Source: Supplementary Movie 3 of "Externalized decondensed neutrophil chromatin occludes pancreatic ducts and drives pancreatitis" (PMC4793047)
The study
The authors examine neutrophils in inflamed pancreas of humans and mice, and test in culture how neutrophils and their chromatin respond to components of pancreatic juice, including bicarbonate, which is far more concentrated there than in serum.

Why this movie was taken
It is part of the live-cell work on bicarbonate and intracellular pH. Freshly isolated human blood neutrophils were loaded with pHrodo Red, a dye inside the cell that fluoresces red at acidic pH and loses its red signal as pH rises. They were kept at 37 °C and 5% CO2 in isotonic HBSS with 50 mM NaHCO3 and 1% BSA. Sytox Green in the medium cannot enter intact cells; it marks DNA that is extracellular or in permeabilised cells. Single panel: red and green over a grey image that looks like transmitted light (not stated). No untreated control is shown. Frame interval, duration and scale are not given.

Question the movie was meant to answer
In bicarbonate medium, how do the red pH signal and the green DNA signal of individual neutrophils behave over time, and are the two related?

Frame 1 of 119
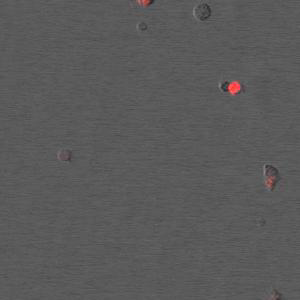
These are human blood neutrophils, short-lived cells with lobed nuclei and granules full of proteases and antimicrobial proteins. They normally hold cytosolic pH near 7.2 using Na+/H+ exchange, bicarbonate transport and proton channels, while some granules and phagosomes can be more acidic. At 5% CO2, 50 mM bicarbonate should set the medium near pH 7.8, and bicarbonate entry would be expected to push the cytosol alkaline. In other work, a high ratio of bicarbonate to CO2 alkalinises neutrophils, raises their calcium and favours neutrophil extracellular traps (PMC5145884), in which chromatin decondenses and is expelled, partly through the calcium-dependent enzyme PAD4. The experiment asks whether loss of pHrodo signal in a given cell is linked to Sytox-accessible DNA.

At the start, the few scattered cells show no clear Sytox signal, so their membranes appear intact and no DNA is exposed. Their pHrodo signal already varies: one cell is intense, one is patchy, an isolated round cell is weak, and a large granular cell has almost none. The intense and patchy signals each lie partly beside a body without dye, which is probably the same cell, moved between exposures, and not a touching neighbour. The differences in signal could reflect pH, uneven dye loading or early alkalinisation, so each cell must be compared with itself over time. The patchy signal probably includes acidic compartments. The smallest unlabelled bodies may be platelets, red cells or debris.

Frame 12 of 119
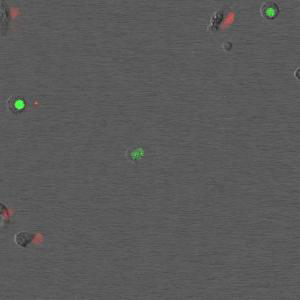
Two neutrophils with little pHrodo signal are now losing the barrier that keeps Sytox out. The large granular cell picks up faint Sytox by about frames 2-3 and the isolated round cell by frame 4, and both brighten through frame 12; the round cell's weak pHrodo is already gone at frame 2. This gradual rise suggests dye entering through a permeabilised membrane and binding DNA, perhaps as chromatin opens. The DNA stays within the cell body, as a compact round mass in the large cell and granular in the other, so no trap has been expelled.

The neighbours with strong pHrodo exclude Sytox, change shape and move relative to other cells, as live neutrophils do. Low pHrodo thus precedes Sytox entry in these two cells, by only a few frames in the round one, which fits alkalinisation but also poor loading or dye leakage from dying cells.

The field itself drifts, bringing in a third permeable neutrophil near the opposite edge from the granular cell. Its Sytox-stained DNA is already a bright, compact disc inside a wider outline, with a single pHrodo spot displaced beside it. It arrives positive, so its pH before membrane failure was never seen.

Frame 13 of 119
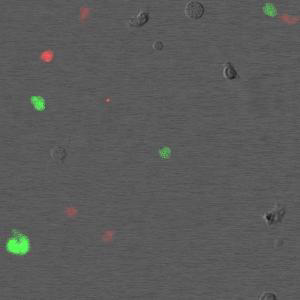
The neutrophils do not cross from one state to another in this single step; instead the whole field jumps sideways during acquisition, so the dye signals are recorded far from the cell bodies they belong to. The dark bodies without dye, including the large granular cell and the faint central outline, are therefore probably the Sytox-positive cells and their pHrodo-positive neighbours, not cells that have lost signal.

The granular cell and the small round cell still hold their DNA in confined masses. The third Sytox-positive cell's DNA is no longer a neat disc but larger, less evenly bright and elongated. Part of the elongation is probably distortion from the same motion, but the small cell's DNA is not stretched in this way, so the chromatin may also have begun to expand. The pHrodo-positive cells still exclude Sytox.

The jump brings in another strongly pHrodo-positive cell and a much larger, very bright Sytox mass with a hazy edge. That mass could be one neutrophil whose chromatin has decondensed and swollen, perhaps starting to spread, or several dead cells together. Because it arrives already positive, it says nothing about whether alkalinisation came first.

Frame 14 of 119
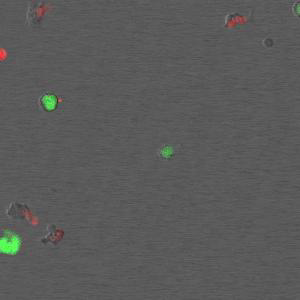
The third permeable neutrophil has opened its chromatin without letting it out. Two frames ago its Sytox-stained DNA was a smooth, compact disc well inside a wider outline; with the dye back on its cell body, it is a lumpy mass of about twice the area that nearly fills the outline, while the small round cell's DNA hardly changes. In other work, chromatin swells until it fills the cell before a trap is released (PMC6138659). Ordinary necrosis could also swell a nucleus, and the field jump may have shifted focus. The cell's plasma membrane admits dye, but nothing has been expelled. The small round cell also holds its DNA inside, and the large granular cell has almost left the view.

The pHrodo-positive cells are irregular and elongated, and all exclude Sytox, as expected of living, probably crawling neutrophils. Their pHrodo lies toward one side, most likely because the cells and field moved between exposures.

The large Sytox mass keeps its hazy border without clear spreading. No cell visibly passes from pHrodo-positive to Sytox-positive here, so this step does not test whether alkalinisation precedes DNA exposure.

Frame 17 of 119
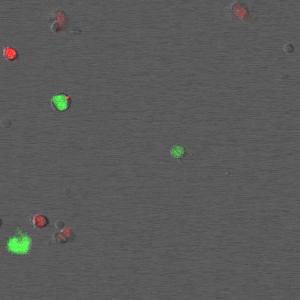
The permeabilised neutrophils stay put while the intact ones keep remodelling and crawling. Relative to the Sytox-positive cells, the two far pHrodo-positive cells move in different directions, so this is not just field drift. The elongated cell beside the large Sytox mass shortens and rounds, yet keeps its pHrodo and excludes Sytox. Rounding here therefore shows a change in shape or adhesion, not membrane failure. The far cells look dimmer and more diffuse, which could be early alkalinisation, but focus or cell height could do the same.

The third permeable cell's expanded DNA still nearly fills its persistent outline and takes up slightly more Sytox, so its chromatin is open but held. A pHrodo spot remains at its edge, possibly a sealed acidic compartment or attached fragment. The large Sytox mass, now fully visible, is notched with a faint fringe, but does not spread.

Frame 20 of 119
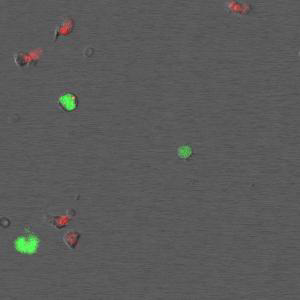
The intact neutrophils are crawling actively, which implies working actin, ATP supply and membrane while the bicarbonate medium acts on them. The round cell beside the large Sytox mass puts out a narrow tail, elongates and moves away from the mass, so its rounding was a reversible pause in migration. The brightest pHrodo cell likewise goes from round to stretched and advances relative to the stationary Sytox-positive cells. Its signal spreads and dims along the body, probably because the cell thins, so this unratioed dye cannot show a pH rise here. The other far cells have brightened again, which argues that their dimming was not sustained alkalinisation. All these cells still exclude Sytox.

The permeabilised cells keep their DNA inside, and the large mass does not spread. The small pHrodo spot in the third permeable cell now overlaps its expanded DNA but persists, so some dye remains retained there.

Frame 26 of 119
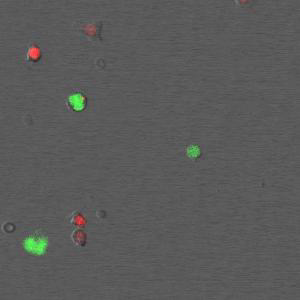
The intact neutrophils keep cycling between stretched and rounded shapes, so their actin machinery and membranes still work in bicarbonate. The tailed cell near the large Sytox mass rounds, stretches again, then rounds against its neighbour, while that neighbour barely moves relative to the stationary Sytox-positive cells. Contact could be chance or mutual attraction; neither cell admits Sytox.

The two far neutrophils show how shape confounds the pH readout. One rounds and its pHrodo becomes compact and intense. The other, bright while compact, spreads, crawls away from its partner and has stayed dim over the last three frames. Thinning probably explains much of this, since a shared medium effect should not brighten one and dim the other, but a real pH rise in the spread cell is possible. Whether it brightens on rounding again would help decide.

The permeabilised cells hold their DNA in place, and the large mass keeps its notch and faint fringe without spreading, so no trap release is visible.

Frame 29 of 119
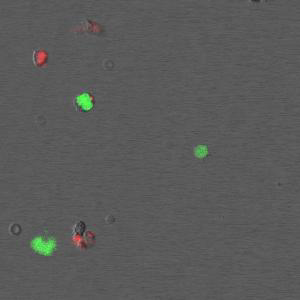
The intact neutrophils keep crawling. Near the large Sytox mass, the brighter cell of the touching pair moves from beyond its neighbour to lie alongside it, while the neighbour holds its place relative to the stationary Sytox-positive cells. The dark dye-free body now above them is probably this crawling cell's own transmitted-light image, caught before its pHrodo exposure, rather than a cell that has abruptly lost signal; a third, unlabelled cell is less likely. The contact persists as the pair rearranges, suggesting adhesion or mutual attraction, though chance remains possible.

The two far neutrophils remain different: one stays compact with intense pHrodo, while the other pulls in its tail, shortens, then stretches again and remains dim. Its failure to brighten when shorter slightly favours a lasting pH rise or dye loss over thinning alone, but it never fully rounded. It still excludes Sytox, so dimming has not been followed by membrane failure so far.

In the permeabilised cells, DNA stays confined, with no clear spreading.

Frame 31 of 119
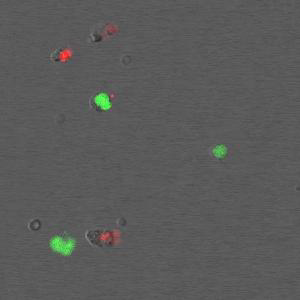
The intact neutrophils go on reshaping with their membranes sealed, and the dim far cell now gives a better, though imperfect, pH test. It pulls in its stretched body and rounds up, brightens slightly on the way, then ends as a weak, ring-like pHrodo signal. Thinning alone therefore explains its dimness less well. A lasting pH rise or dye loss becomes more likely, but defocus could also weaken it, and it still excludes Sytox. Its partner briefly extends a narrow process, then retracts it, keeping intense pHrodo.

The touching pair lines up end to end beside the large Sytox mass and stays in contact. Its transmitted outline is now similarly long and offset from the pHrodo, which supports reading the earlier dye-free body as displacement between exposures. The pHrodo spot on the third permeable cell, whose expanded DNA nearly fills its outline, shifts the same way, so its apparent separation is not evidence of release. DNA in the permeabilised cells stays confined, with no clear spreading.

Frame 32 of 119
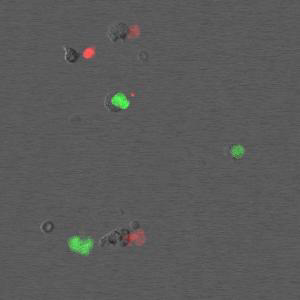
The intact neutrophils keep remodelling without losing their membrane barrier, and none of them takes up Sytox. The dim far cell, compact a frame ago, now has a broad, granular body, as if it has flattened again. Its pHrodo stays weak but fills a small patch instead of a ring, so the ring was probably a passing matter of focus or dye-poor nucleus, and not a stage of alkalinisation. Its bright partner has a narrow process on its body while its pHrodo is rounded and still intense. The touching pair is now irregular and drawn out, with dimmer, more diffuse pHrodo; one frame of this is within the earlier shape-linked fluctuation.

The stage or field is moving during acquisition, so pHrodo lies clear of the cell bodies and Sytox is offset less. The pHrodo spot by the third permeable cell shifts similarly, consistent with retention on that cell. DNA in the permeabilised cells, and the large notched mass, stays confined, so no trap release is seen.

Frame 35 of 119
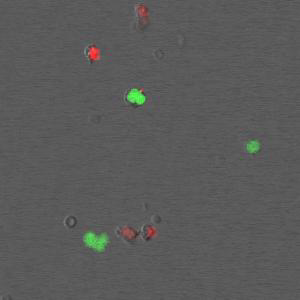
The intact neutrophils are crawling again and their contacts prove temporary. The pair near the large Sytox mass pulls apart: one cell shifts toward the mass while the other holds its place, leaving at most a narrow contact, so the two had not fused. Their pHrodo is compact again, which argues that the diffuse dimming a few frames ago was not sustained alkalinisation. The dim far cell stretches and moves away from its bright partner, with pHrodo stronger at the advancing end than behind. Probably the cell body is thicker there or its acidic compartments are gathered there. None of these cells admits Sytox.

With the dye signals nearly back on their cells, the pHrodo spot sits at the edge of the third permeable cell, supporting retention. That cell's expanded DNA stays confined but clearly two-lobed, so some nuclear form survives. The large Sytox mass has no clear surrounding cell outline, perhaps a cytoplasm-poor ghost. It does not spread, but its total signal has fallen by about 40% since it came into view, while the other stained cells have brightened. Bleaching alone would not do that; loss of DNA, a change of focus or turning could.

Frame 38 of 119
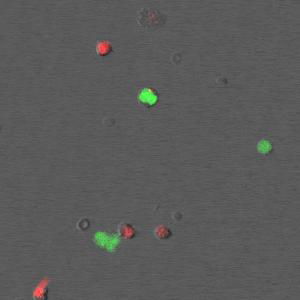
The intact neutrophils keep crawling, rounding and spreading behind sealed membranes, with the dim far cell changing most. It shortens, widens and flattens almost in place over three frames, ending as a broad granular sheet with only a faint central patch of pHrodo. Summed over the whole cell, its pHrodo falls to about a third between frames 36 and 38, more than its partner's shape-linked swings, so thinning probably contributes but a pH rise or dye loss is likely too. Its bright partner briefly extends a process, then rounds up with intense pHrodo. In other work neutrophils flatten and later round up before releasing traps (PMC6138659), but this one still excludes Sytox.

The separated pair draws further apart. One cell moves up to the edge of the large Sytox mass, perhaps attracted by dead-cell material or by chance, while the other rounds up roughly in place. Another strongly pHrodo-positive, tailed neutrophil crawls in beyond the mass, without Sytox.

In the third permeable cell, the pHrodo spot now lies within the outline beside its still-lobed DNA, strengthening the case for retention. The large mass shows no clear spreading.

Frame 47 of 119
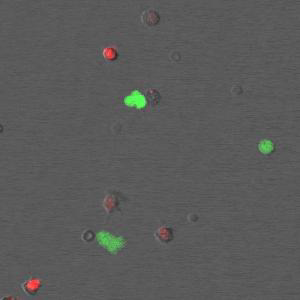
The third permeable neutrophil, which drifted into view with its DNA already stained, now expels its chromatin, the movie's first clear trap-like release. Its DNA nearly fills the outline through frame 45, is partly out through one side at frame 46, and by frame 47 is a lobed mass about a quarter larger beside a dark cell remnant. The nearby round cell's Sytox stays on its body, so displacement between exposures cannot explain this. Release takes at most two frames after more than 30 frames of visible permeability. In other work, swelling chromatin fills the cell and bursts its membrane (PMC6138659); a similar push probably acted here, on a membrane that had long leaked. Ordinary necrosis is now less likely. The remnant keeps faint pHrodo puncta, so that dye stayed with the cell body. Its pH before membrane failure was never seen, so this release cannot be tied to earlier alkalinisation.

The dim far neutrophil retracts its sheet and rounds up, yet its whole-cell pHrodo does not recover, favouring lasting alkalinisation or dye loss over thinning; it still excludes Sytox. The cell touching the large Sytox mass crawls away, then spreads and dims, so any attraction was brief. That mass's notch becomes shallower, perhaps from slight loosening or turning.

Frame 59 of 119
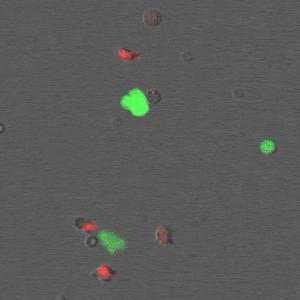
The expelled chromatin decondenses outside its neutrophil, slowly at first and then in a burst. Its Sytox-stained lobes grow only about a sixth in area up to frame 54, then half as much again by frame 59 as they swell and merge, nearly doubling overall. Probably less compacted DNA takes up water and repels itself by charge, and opens more sites to dye, since the total Sytox also doubles. Some of the growth could be bloom from the saturated signal. The remnant beside it shrinks slightly and keeps a pHrodo spot, which fits a sealed acidic compartment left behind. The other permeabilised round cell still holds its DNA, so membrane leakage alone does not cause expulsion over this time.

The dim far neutrophil has stopped crawling and stays round and in place, excluding Sytox. Its pHrodo fades almost to nothing at about frames 52-56, then partly returns by frame 59 with little change in outline, so even a deep loss may reverse, though a signal this faint is easily distorted by compression. Its crawling partner dims when stretched and brightens when rounded. The spread cell that had dimmed crawls back to the large Sytox mass, then compacts and brightens, so its dimming was reversible and not lasting alkalinisation. The large mass shows no further loosening. A strongly pHrodo-positive neutrophil also crawls beneath it, intact.

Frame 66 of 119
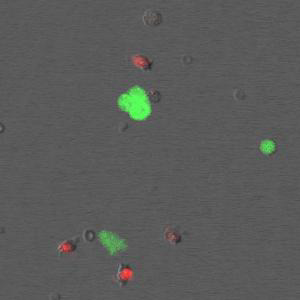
The round far neutrophil now loses its pHrodo while holding its shape. Its signal recovers to its strongest since rounding at about frames 60-63, then falls to almost nothing by frame 66, while the cell stays in place with nearly the same outline, so thinning explains little of the loss. Neighbours keep bright pHrodo under the same exposures, which argues against simple bleaching; alkalinisation is likely, but dye leakage remains possible, and an earlier dip in this cell reversed. It has stopped crawling and shows no clear Sytox yet.

The expelled chromatin expands by more than another quarter, past its fastest phase. Its lobes separate again and show mottled, less saturated Sytox as the mass grows, which fits DNA being diluted by decondensation and makes bloom a poorer explanation for the growth. The other permeabilised round cell and the large Sytox mass hold their size.

The neutrophil beside the large mass crawls away trailing a thin process toward a small dye-free body, which shifts slightly, though such loose bodies drift elsewhere too. The bright far cell ends dimmer though fairly short, but that is within its past fluctuation. A granular cell across the mass stays dim while moving, so low pHrodo need not stop migration.

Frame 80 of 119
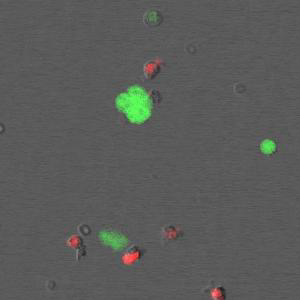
The round far neutrophil now loses its membrane barrier, giving the movie's clearest followed sequence: it dimmed, stopped crawling, lost its last pHrodo and admitted Sytox. A trace of Sytox appears at about frames 67-69, just as the last pHrodo disappears, and strengthens slowly to frame 80, in patches inside an outline of almost unchanged size. The DNA, perhaps still lobed, is therefore reachable by dye but not expelled. The two signals cross within about five frames, so the final pHrodo loss could itself be dye leaking through a failing membrane. The earlier, larger fall, when the cell flattened and rounded, came about 30 frames before any Sytox, so the decline did begin in a sealed cell. That supports alkalinisation coming first, though slow dye loss is still possible, and order alone does not prove cause.

Its former partner compacts and brightens again while crawling, so its dimness at frame 66 was reversible. Another intact neutrophil crawls up to the large Sytox mass, whose lower edge loses its projection; contact may be deforming this soft chromatin. A further pHrodo-positive cell crawls in, intact. The expelled chromatin goes on opening, gaining nearly another quarter in area, while the smaller permeabilised cell keeps its DNA compact.

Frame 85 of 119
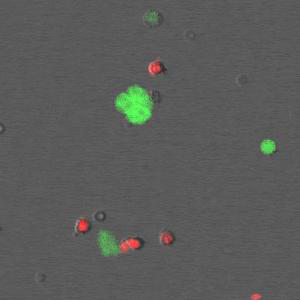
The intact neutrophil at the large Sytox mass now appears to pull on it. The cell crawls around the mass's end over several frames while the DNA mostly keeps its tilted, elongated form. In the last step the mass abruptly swings and shortens, as the neutrophil's pHrodo divides into two lobes, the smaller one against the DNA. Sticky, loosely anchored chromatin tugged by a cell process would explain this, and passive turning could contribute; gradual decondensation would not explain it. Whether the cell is engulfing DNA cannot be told, since no Sytox appears inside it, and the smaller lobe could be movement between exposures.

The dim granular neutrophil nearby stretches, then rounds and brightens, so part of its dimness was shape-related. The newly permeable round cell takes up a little more Sytox but keeps its DNA inside, so its membrane failure has not led quickly to expulsion. The expelled chromatin hardly changes over these few frames.

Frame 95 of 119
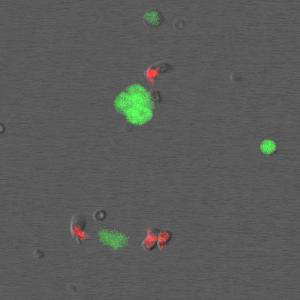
The intact neutrophil lets go of the large Sytox mass without visibly taking DNA with it. The mass first stretches toward the cell and they still touch at frame 88. By frame 90 the cell has elongated and left, with no Sytox strand or inclusion, so engulfment of a detectable amount is unlikely. The neutrophil then rounds up against the dim granular cell, forming a new pair that keeps pHrodo and excludes Sytox. The mass keeps turning after the cell leaves, so pulling cannot be the whole explanation for its swing; loose anchorage with fluid movement, elastic relaxation or an unseen tether is also possible.

The neutrophil on the mass's other side dims while round at frame 93, then regains pHrodo at one end by frame 95, so this was not lasting alkalinisation. The cell near the expelled chromatin stretches toward it but stays intact. The newly permeable round cell's Sytox strengthens by more than half, so dye keeps entering or its chromatin is opening, yet the DNA remains inside. The expelled chromatin creeps outward by under a tenth while its total Sytox hardly rises, which fits slow dilution of the same DNA.

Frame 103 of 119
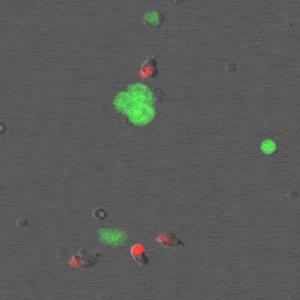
The intact neutrophils are still migrating and sealed late in the movie, so bicarbonate exposure has not driven the cells to one common fate. The new pair separates by frame 98. One member crawls to the edge of the large Sytox mass, stays close through about frame 100, then moves just below it with compact, intense pHrodo. It carries off no Sytox strand or inclusion, and the mass barely moves, so contact alone need not pull or capture this DNA. Its former partner dims while round at frame 99, recovers partly, then stretches.

The neutrophil on the mass's other side rounds and brightens, then elongates, fans out and crawls past its end. Its pHrodo is faintest when spread at frame 102 and partly returns next frame, which fits thinning better than lasting alkalinisation. The cell above the expelled chromatin trails a thin process down to the remnant at frame 96 and to the DNA's edge at frame 98, then draws it in, staying intact and without Sytox.

The expelled lobes stand out more clearly as the mass widens by nearly a tenth and dims at constant total Sytox, so its chromatin is still loosening. The newly permeable cell's Sytox goes on rising but its DNA is retained, so pHrodo loss and Sytox entry have not yet led to release there.

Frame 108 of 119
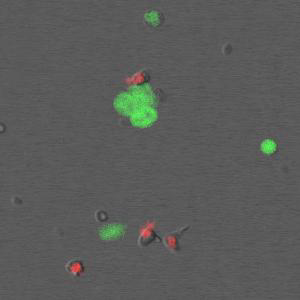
Living neutrophils now touch both released DNA masses, still with sealed membranes. The cell above the expelled chromatin crawls down to its edge by about frame 105-106, then flattens along it. The DNA stays in place apart from a slight shift of its lower lobe, and no Sytox strand or inclusion appears in the cell. Contact could be attraction or chance.

The intense-pHrodo cell beside the large mass puts a short process near its end, then crawls off toward a neighbour. The mass tilts the other way as the cell moves, so a sticky tug is possible, though passive turning is not excluded. A thin process then nearly bridges the two neutrophils.

That neighbour brightens on rounding and dims on stretching, while the dim, spread cell beyond the mass regains strong pHrodo as it compacts. Both argue against lasting alkalinisation in these migrating cells. The newly permeable cell's Sytox looks patchy, perhaps because nuclear lobes persist, and its DNA remains unexpelled.

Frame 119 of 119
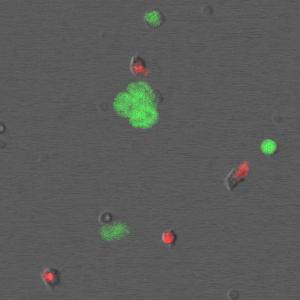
The living neutrophils end the movie migrating behind sealed membranes. One of the bridged pair breaks away, passes its neighbour and crawls steadily toward the small permeabilised cell, perhaps attracted to it. Its pHrodo lies ahead of its outline along this path, while Sytox on stationary cells stays aligned. The offset is therefore probably the cell's own movement between exposures. The neighbour remains nearby, reshaping and then rounding up with intense pHrodo. The far lower neutrophil dims as it stretches, then brightens on compacting, so its dimming was not lasting alkalinisation.

The cell touching the expelled chromatin detaches by frame 115, carrying no visible Sytox. The lobes keep their arrangement while widening slightly at constant total Sytox, so decondensation is slow but not finished. The newly permeable cell still brightens and still keeps its DNA inside.

Overall, pHrodo began to fall in a sealed cell well before Sytox entered it, but its last loss coincided with membrane failure. The only cell seen to expel DNA came into view already permeable, so its earlier pH is unknown. Alkalinisation may favour death, but neither causation nor a bicarbonate-specific effect is established without a control.

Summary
Neutrophils hold cytosolic pH by ion transport, and 50 mM bicarbonate should push it alkaline. These cells did not share one fate. Most kept pHrodo, excluded Sytox and crawled through frame 119, with pHrodo fluctuating as they stretched and rounded. One cell dimmed in steps (frames 22-25 and 36-38), flattened, rounded and stopped crawling by about frame 41. Its remaining pHrodo dipped, returned, then vanished at frames 64-69 as Sytox entered at about 67-69; it was strongly Sytox-positive but unexpelled at 119. Another cell came into view at frames 11-12 already Sytox-positive. Its DNA about doubled in area inside the cell by frame 14 and was expelled between frames 45 and 47. Outside, it spread slowly, then in a burst after frame 54, and was still loosening at the end, reaching about four to five times its area at release. A small permeabilised cell never released.

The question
Partly answered. pHrodo and Sytox are largely exclusive: cells with strong pHrodo exclude Sytox (frames 20, 80, 119). One cell shows the order directly: its whole-cell pHrodo fell to about a third at frames 36-38 and did not recover on rounding, about 30 frames before Sytox. This supports alkalinisation before membrane failure, but dye loss could mimic it, and the final pHrodo loss overlaps Sytox entry, so leakage could explain that part. Neighbours stayed bright, arguing against bleaching. Low pHrodo in motile cells was often reversible, so dimness alone does not predict death. The only visible expulsion (45-47) cannot be linked to an earlier pH rise, because that cell was never seen before it became permeable. In other work, a high bicarbonate-to-CO2 ratio alkalinises neutrophils and increases trap release (PMC5145884). Without a control, a calibrated pH readout or more cells, neither causation nor a bicarbonate effect is shown here.

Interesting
First, permeability, chromatin swelling and expulsion are separable: one cell's chromatin swelled, stayed inside for about 30 permeable frames, then left within two, while two others held their DNA. In other work chromatin swelling bursts the membrane (PMC6138659); here the membrane leaked long before, so the cortex may be the last barrier. I am confident of the difference, not the mechanism. Lamin and actin reporters, citrullinated-histone staining and PAD4 inhibition would test it.

Second, the two DNA masses behave oppositely. The expelled chromatin widens at constant total Sytox from about frame 80, as expected if the same DNA is diluted. The large mass loses about 60% of its signal, mostly by frame 35, and narrows, while other stained cells brighten, arguing against uniform bleaching alone. Nuclease digestion or DNA dispersal is possible, as are turning and defocus; confidence is low. Z-stacks and nuclease inhibition would help.

Third, the cell with the followed sequence stopped crawling and rounded more than 20 frames before Sytox entered, after its main pHrodo fall. Cytoskeletal or energetic failure might follow, accompany or help cause its pH change. The order rests on one cell. Ratiometric pH, ATP and actin reporters across many cells, with bicarbonate-free medium matched for pH, would separate cause from consequence.

